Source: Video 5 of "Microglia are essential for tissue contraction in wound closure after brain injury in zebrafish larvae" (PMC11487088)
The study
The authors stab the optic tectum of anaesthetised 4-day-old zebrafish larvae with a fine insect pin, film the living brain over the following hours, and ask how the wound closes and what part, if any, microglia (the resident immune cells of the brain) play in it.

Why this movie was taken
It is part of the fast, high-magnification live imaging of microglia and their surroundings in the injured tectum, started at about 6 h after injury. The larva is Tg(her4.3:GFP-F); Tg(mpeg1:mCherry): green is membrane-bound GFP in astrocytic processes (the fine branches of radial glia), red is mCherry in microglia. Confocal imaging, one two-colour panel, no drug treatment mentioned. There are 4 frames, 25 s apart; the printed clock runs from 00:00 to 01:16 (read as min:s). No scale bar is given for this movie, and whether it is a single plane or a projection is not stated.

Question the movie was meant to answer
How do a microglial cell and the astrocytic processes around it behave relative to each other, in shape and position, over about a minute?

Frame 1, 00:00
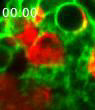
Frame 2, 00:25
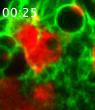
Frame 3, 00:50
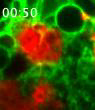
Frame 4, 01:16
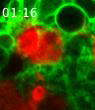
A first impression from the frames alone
The astrocytic wedge appears to become roofed over by mCherry, as if a microglial cup were closing on it. Frames: at 00:00 the notch between the lobes opens outward to the glial mesh, and the strand runs out into it. At 00:25 the notch is narrower. By 00:50 an mCherry arch with a darker gap beneath one part spans the notch just outside the broad end of the wedge. At 01:16 a thin, dimmer mCherry arc still lies between the wedge and the outer glia. The notes describe the pinching but not this roof. Established: microglia engulf or nibble material by extending membrane around it. Inference: a glial process may be gripped, partly enclosed or trogocytosed rather than merely trapped between cells. Grip on an enclosed process would also give a physical anchor for pulling. Blur of a lobe lying above or below the plane could mimic the roof.

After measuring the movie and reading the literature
Apparent immune-cell "cup" over glial strand is unproven
In one event in one movie, red microglial signal spreads over the mouth of a notch holding a strand of glial membrane, but the strand stays joined to its neighbours at one side and no closed cup can be resolved.

The deciding tests (z-stack, membrane label, later frames) cannot be run on this file. What follows concerns one notch in one four-frame movie.

Microglia in a wounded fish tectum are thought to tug on astrocytic processes. Here a GFP strand lies in a notch between two mCherry lobes, and the first reader saw red close over it like a phagocytic cup.

Part of this is there. At 00:00 and 00:25 the strand runs out into the outer mesh. At 00:50 and 01:16 a GFP-poor, red-containing band lies between them. The direct green link goes 139, 121, 74-83, 64-91, against an interior of 14-23. Lateral drift is too small to explain it.

The roof is not shown. Colour is stored in 2x2-pixel blocks, about as thick as the claimed arch. Over those blocks the outer red edge at 00:50 stands out by at most 18 of 255 levels, 9 or less over the wedge; at 01:16 no rim lies over the wedge. Clear borders score 34-135, but weaker ones only 8-23, so a faint arch could be missed. The wedge is not sealed: it stays joined to mesh on its right in 4 of 4 frames (113, 72, 83, 118). Against my reading, that bridge is weak in the middle frames and overlaid by red at 00:50. The red covers chiefly a GFP-poor pocket beyond the wedge, faint already at 00:25. No GFP piece is seen to detach or move inward.

A simpler sequence fits. A bright red process above the notch at 00:00 and 00:25 is gone by 00:50 (row 18: 246 to 61-92), while the cell rounds up and red covers the mouth. That these are one structure is inference. In Video 10 a protrusion forms a red-rimmed loop beside GFP and retracts. In Video 6 GFP profiles are surrounded by red from start to end, so surrounded-looking GFP need not mark a closing event. 0 of 5 other movies shows a cup closing on an attached strand (Videos 8 and 9 sampled).

The paper uses Video 5 as an example of sensing, adhesion and traction and, in the passages read, reports no engulfment of astrocytic processes; Fig 5 shows another field. The nearest known result is uptake of Müller glial material by microglia (PMC10820749); cups around corpses (PMC9674339) and axon trogocytosis (PMC7963485) are also known.

Verdict: the narrowing and weakened direct link are real; a closed or closing cup is not shown. An open, one-sided grip is not excluded; I give it as a pulling anchor 5%.

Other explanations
1) Microglial cup, partial engulfment or trogocytosis of the glial process (about 10% in all). For: notch narrows, outward GFP link falls by a third to a half, red covers the mouth. Against: lateral bridge back to 118, no separate GFP body, no inward transport, no resolved rim. The covered state is seen in only 2 frames (26 s apart), too short to call an attempt: PMC9674339 counts a failed attempt only after a cup has lasted 1.5 min. 2) Ruffle or macropinocytic-like loop around a GFP-poor pocket beside the wedge (about 15%). For: weak ring around rows 25-27 at 00:50. Against: rim prominence <=18 of 255; no ring at 01:16. 3) Focus change or colour compression alone (about 10%). For: 2x2 chroma blocks, unknown z sampling, 95x110 px. Against: the green gap exceeds noise, spans several blocks, persists in two frames, and the scaffold hardly moves.

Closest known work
PMC11487088 (source, opened): same movie; traction reported, enclosure not. Nearest: PMC10820749 (opened): larval zebrafish retina, Müller glial material internalised into microglia; same cell pair in kind, but during dead-cell transfer, microglial engulfment about 12 min. PMC9674339 (opened): zebrafish microglia form cups around apoptotic neurons, almost 60% close; membrane label, corpse target. PMC7963485 (opened): Xenopus tectal microglia trogocytose axons in vivo; target is axon. PMC5964317 (not opened, abstract only): presynaptic trogocytosis in slices. What would be left as new is enclosure of a living, attached glial process as a pulling anchor; that is not shown here.

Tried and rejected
Whole-field drift as the cause. Large focal shift judged by the round profile's radius (within 1 px). Radial perimeter scan for a second red rim: peaks at many angles in all frames, so it does not single out the notch and is not used either way. Complete GFP isolation of the wedge (rejected). One or two cells: red step across the seam about 250 to 200 suggests two, not decisive. A first count of process pixels in cols 38-50 (77, 7, 5, 0) overstated early withdrawal, because at 00:25 the process had only shifted to cols 34-38; block values from a check are used instead.

